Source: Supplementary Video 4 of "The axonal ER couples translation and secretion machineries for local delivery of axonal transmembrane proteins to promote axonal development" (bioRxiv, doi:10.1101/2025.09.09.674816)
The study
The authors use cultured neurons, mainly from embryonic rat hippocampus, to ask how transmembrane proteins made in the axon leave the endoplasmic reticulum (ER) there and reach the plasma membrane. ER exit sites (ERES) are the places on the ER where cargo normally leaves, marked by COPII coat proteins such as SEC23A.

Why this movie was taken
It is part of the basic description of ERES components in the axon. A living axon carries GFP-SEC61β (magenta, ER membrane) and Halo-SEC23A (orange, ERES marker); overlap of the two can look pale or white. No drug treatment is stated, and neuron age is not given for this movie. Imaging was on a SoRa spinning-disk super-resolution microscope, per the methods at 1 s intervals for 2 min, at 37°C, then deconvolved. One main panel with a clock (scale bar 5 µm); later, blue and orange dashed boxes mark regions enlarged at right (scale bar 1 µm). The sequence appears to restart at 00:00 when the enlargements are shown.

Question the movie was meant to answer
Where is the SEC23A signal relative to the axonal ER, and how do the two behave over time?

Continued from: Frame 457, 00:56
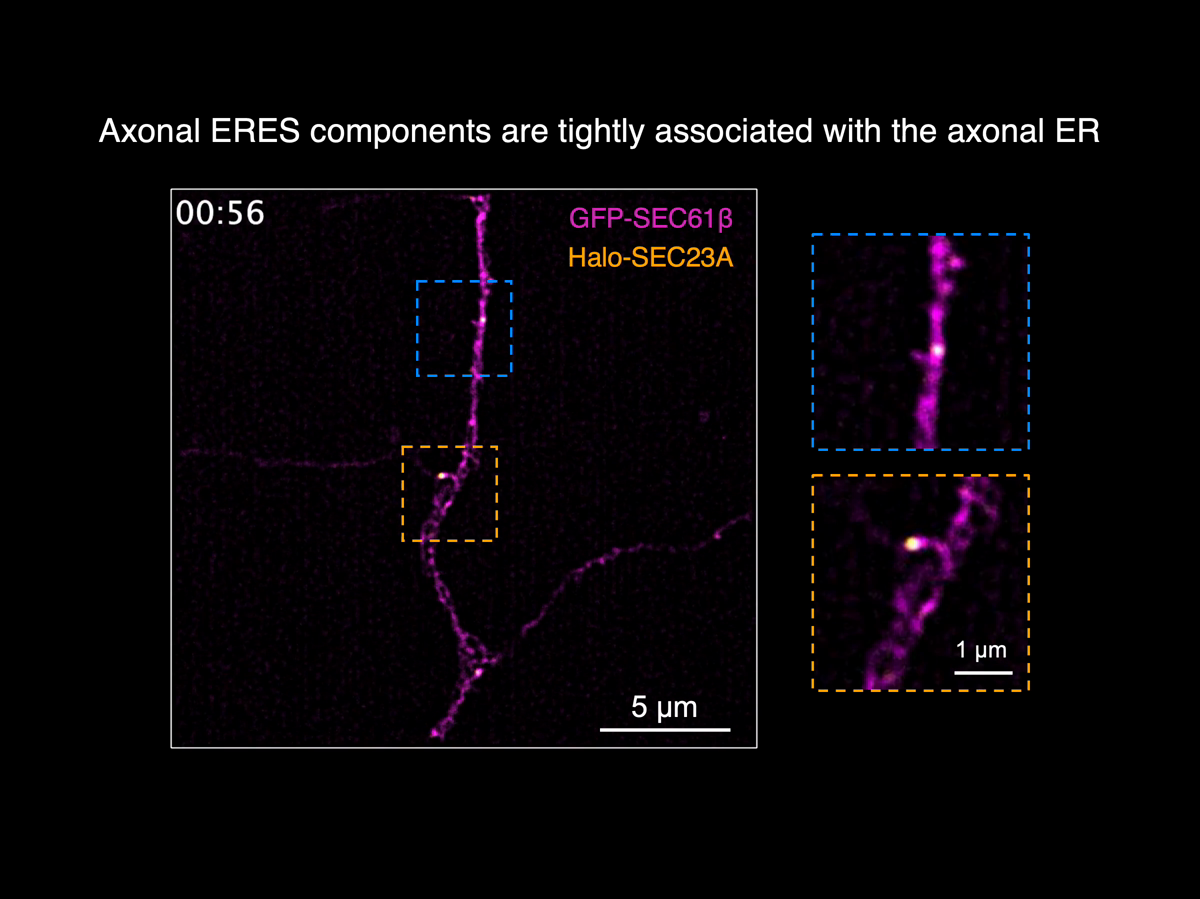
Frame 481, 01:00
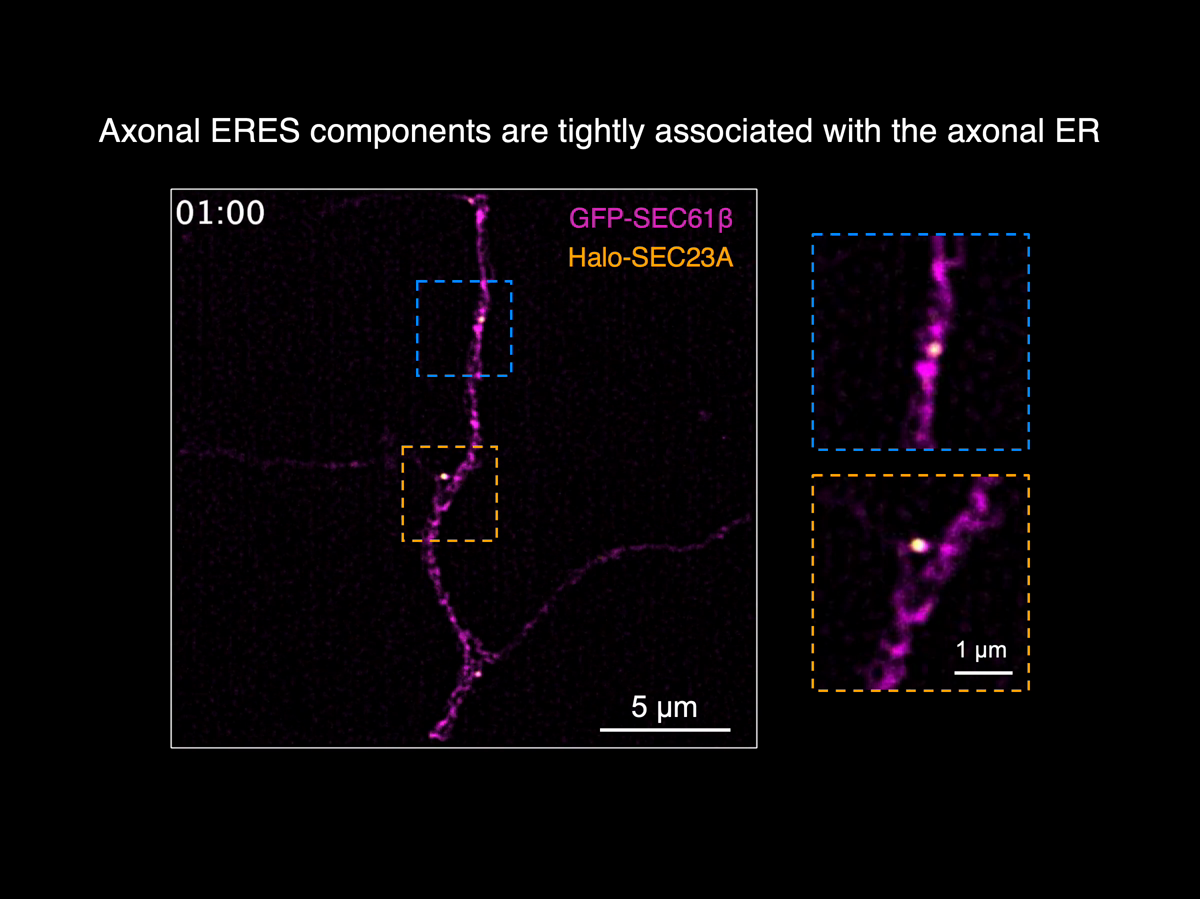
The axon's exit sites again hold still while ER strands part and rejoin around them. On the narrow shaft, SEC61β thins around the SEC23A punctum, and by 00:59 a tiny mesh opens with the coat on one arm and the earlier spur's base at its lower edge. By 01:00 the mesh has closed, the spur is gone, and a SEC61β-rich node sits just below the coat. The spur was therefore more likely part of a parted strand than a sprouting tubule. A second side branch, farther from the upper junction, lengthens and then bends alongside the shaft, so strands may be separating there too. The coat moves no more than about 0.1 µm.

At the upper junction, the restored bridge shortens as the coat drifts about 0.1 µm toward the shaft, perhaps under tubule tension. By 01:00 the bridge is only a small SEC61β patch with a faint link, again probably thinning or focus. The lower-junction site stays put.

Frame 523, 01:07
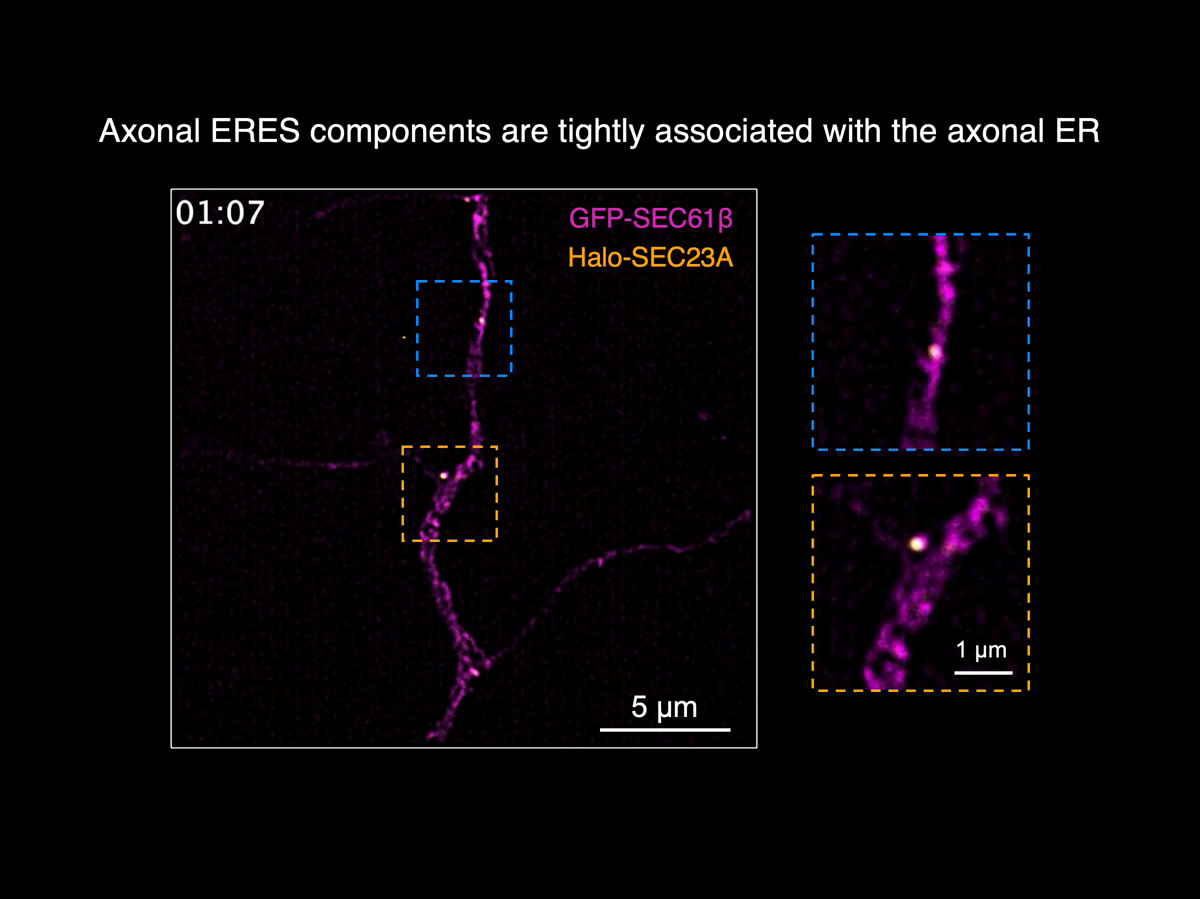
The axon's exit site at the upper junction gains and loses its visible ER links again, with each change lasting seconds while the coat stays put. By 01:02 a hooked tubule joins the SEC23A punctum to the shaft, and by 01:03 it forms the top of a small loop. The side process's tubule becomes clearer up to the coat, most strongly at 01:04. At 01:06 a strand still drops from the coat into the shaft, but by 01:07 the shaft ER has gathered into a broad mesh with a narrow dark gap beside the punctum. A thin, curved tubule from the side process still reaches it, so the coat probably remains tethered from that side. It moves less than 0.1 µm.

On the narrow shaft, the ER draws into a single beaded strand and the coat stays on its edge. A small nub reappears just below it by 01:06, perhaps a strand parting again. The lower-junction site shifts about 0.1 µm and stays on ER.

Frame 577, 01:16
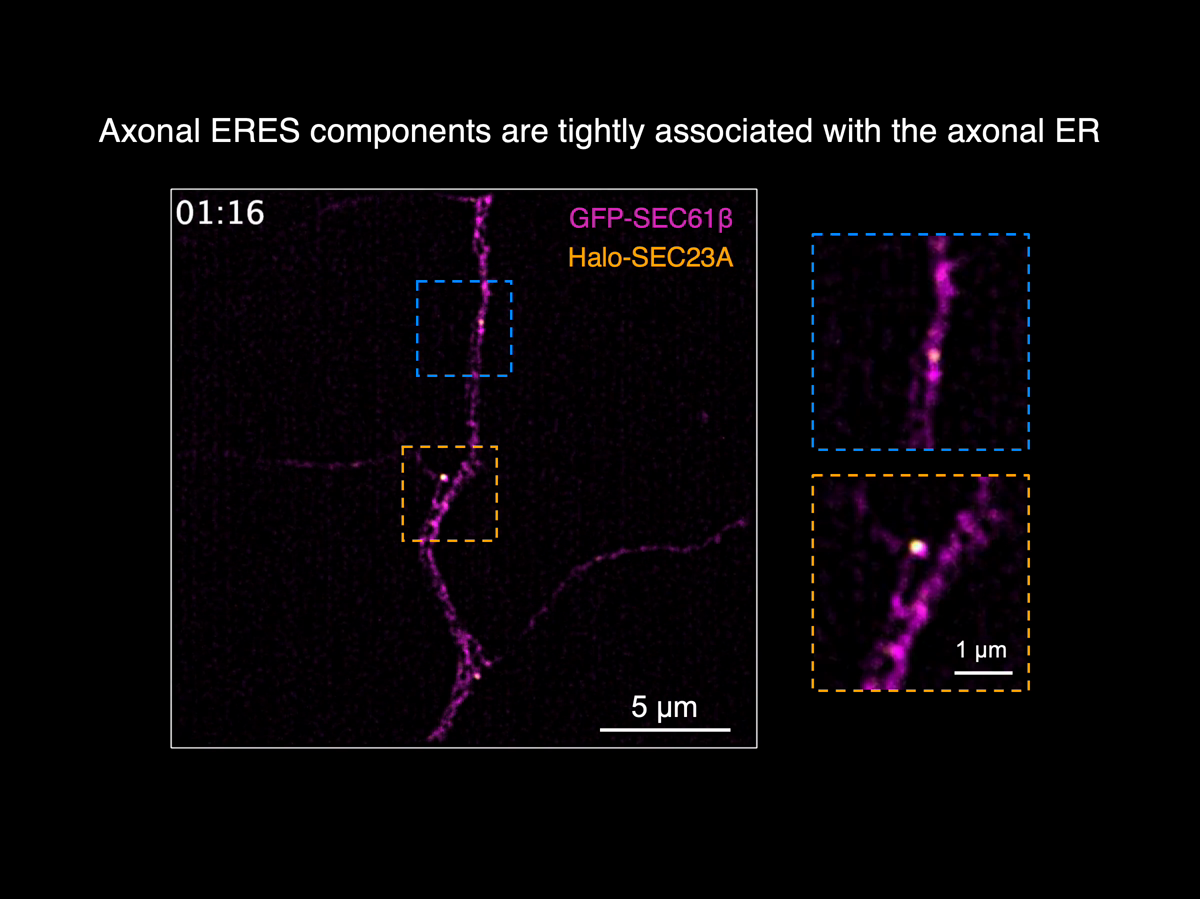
The axon's exit site at the upper junction regains a visible shaft connection, and this one lasts longer than the earlier short bridges. From 01:08 a loop opens below the SEC23A punctum, and one rail runs about 1 µm from the coat to a SEC61β-rich node on the shaft. The rail varies in brightness but remains traceable, becoming a thin, distinct tubule by 01:16. The side process's tubule still reaches the coat from the other side, so the site sits at the bend where the two meet, beside a persistent gap from the main strand. It moves less than 0.1 µm. The broad mesh at 01:07 probably hid this rail among closely packed tubules.

On the narrow shaft, the small nub disappears by 01:13, a SEC61β-rich node forms just below the coat, and two strands separate farther down by 01:16. The coat moves less than 0.1 µm. ER strands also spread at the lower junction, where the exit site shifts about 0.15 µm but stays on membrane.

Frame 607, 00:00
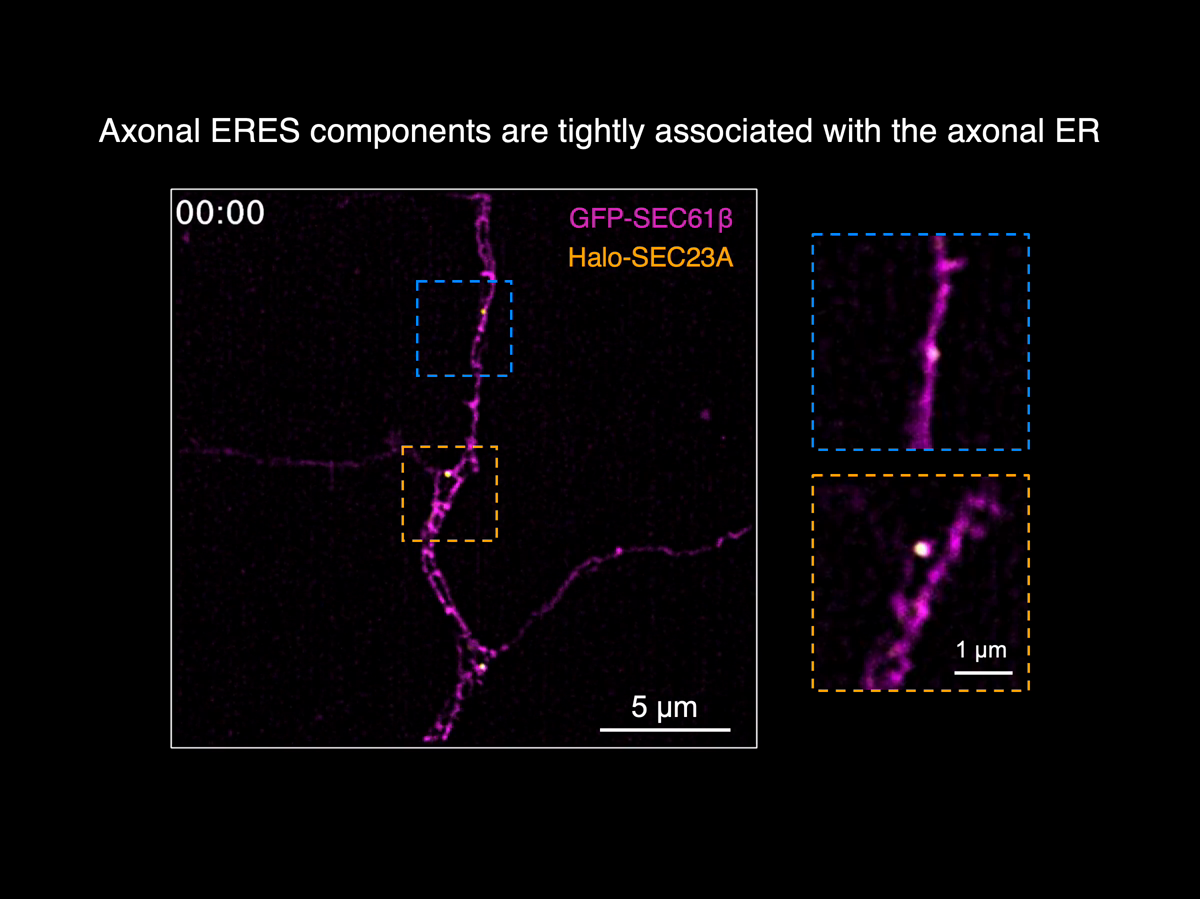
The axon's three exit sites reach the end of the recording at 01:20 still as single puncta on or beside ER; the return to 00:00 is a replay, not a reset of the ER. On the narrow shaft, two strands part below the SEC23A punctum at 01:17, close by 01:18 and form one smooth strand by 01:20, with the coat at its edge. At the upper junction, the long rail stays visible to 01:18, a short bridge appears beside the coat at 01:19, and by 01:20 only faint membrane links it. Bleaching does not explain that: shaft SEC61β is down only about 10–15% since the start, while this link fades within one second, so a thinning or defocused tubule is likelier.

Compared with the start, the upper site lies within about 0.2 µm and the other two within about 0.5 µm, although the ladder between the junctions has been extensively rearranged. The lower-junction site drifted nearly 0.5 µm in small, partly reversing steps, and its SEC23A signal is about 40% weaker. SEC23A fits persistent domains on mobile axonal ER, but the movie shows no cargo leaving.

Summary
The axon's ER is a continuous network of mobile tubules, and SEC23A, an inner COPII coat protein recruited from the cytosol, gathers on it at a few exit sites. From 00:00 to 01:20, three SEC23A puncta persist while the ER rearranges within seconds. On the narrow shaft, the punctum makes short back-and-forth moves early on (about 0.7 µm out by 00:05, 0.5 µm back by 00:06). Two ER strands part and come together beside it, and when they are separable (00:14, 00:30) the coat lies on one. At the upper junction, ladder rungs become a triangular loop by 00:06, and visible shaft links to the coat weaken or nearly vanish (00:15, 00:51), then return (00:16, 00:56). That coat remains within about 0.3 µm of its start throughout; the other two end within about 0.5 µm. The lower-junction punctum dims from about 00:38 and ends roughly 40% weaker, while the ER around it does not dim, so it may have lost coat or slipped in focus. Persistent domains on a mobile membrane fit best. In COS-7 cells, nearly all Sec23A puncta likewise stay on the ER through two-minute movies, and coat sites can ride sliding tubules (PMC7390636). Individual coat molecules probably exchange, as in other cells, but this movie cannot show it.

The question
SEC23A lies in discrete puncta on or right beside axonal ER, and the two stay associated for 80 seconds while the membrane remodels. The movie answers clearly for location and persistence at these three sites: 00:14 and 00:30 show coat on an individual tubule, and 00:56 shows the upper site rejoined to the shaft ER. It answers only partly whether attachment is unbroken, because links nearly vanish at 00:15 and 00:51 and are faint at 01:20. SEC61β above background still crosses these gaps, so a thin or out-of-focus tubule is likely but unproven. One axon with three puncta cannot establish how general this is, and without labelled cargo the movie does not show export. The absence of departing coat does not count against export either, since in other mammalian cells cargo leaves while the coat stays behind (PMC7390636).

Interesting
First, the upper exit site barely moves while its ER links come and go. It may be tethered to cytoskeleton or plasma membrane, or simply held by thin tubules. The stability is clear, but an anchor is a guess. Volumetric imaging with a luminal ER marker, then microtubule or actin disruption, would test it.

Second, two of the three puncta sit near axon branch junctions. Junctions might favour exit sites and supply both branches, but they may simply hold more ER. Confidence is low; mapping many axons, normalised to ER amount, would test this.

Third, paired ER strands on the narrow shaft repeatedly part and come together within seconds, and the coat stays with one whenever they separate clearly. This suggests contact or sliding along microtubules rather than fusion, with moderate confidence. Faster imaging with labelled microtubules, and photoactivating an ER membrane protein in one strand, would show whether membrane is shared.

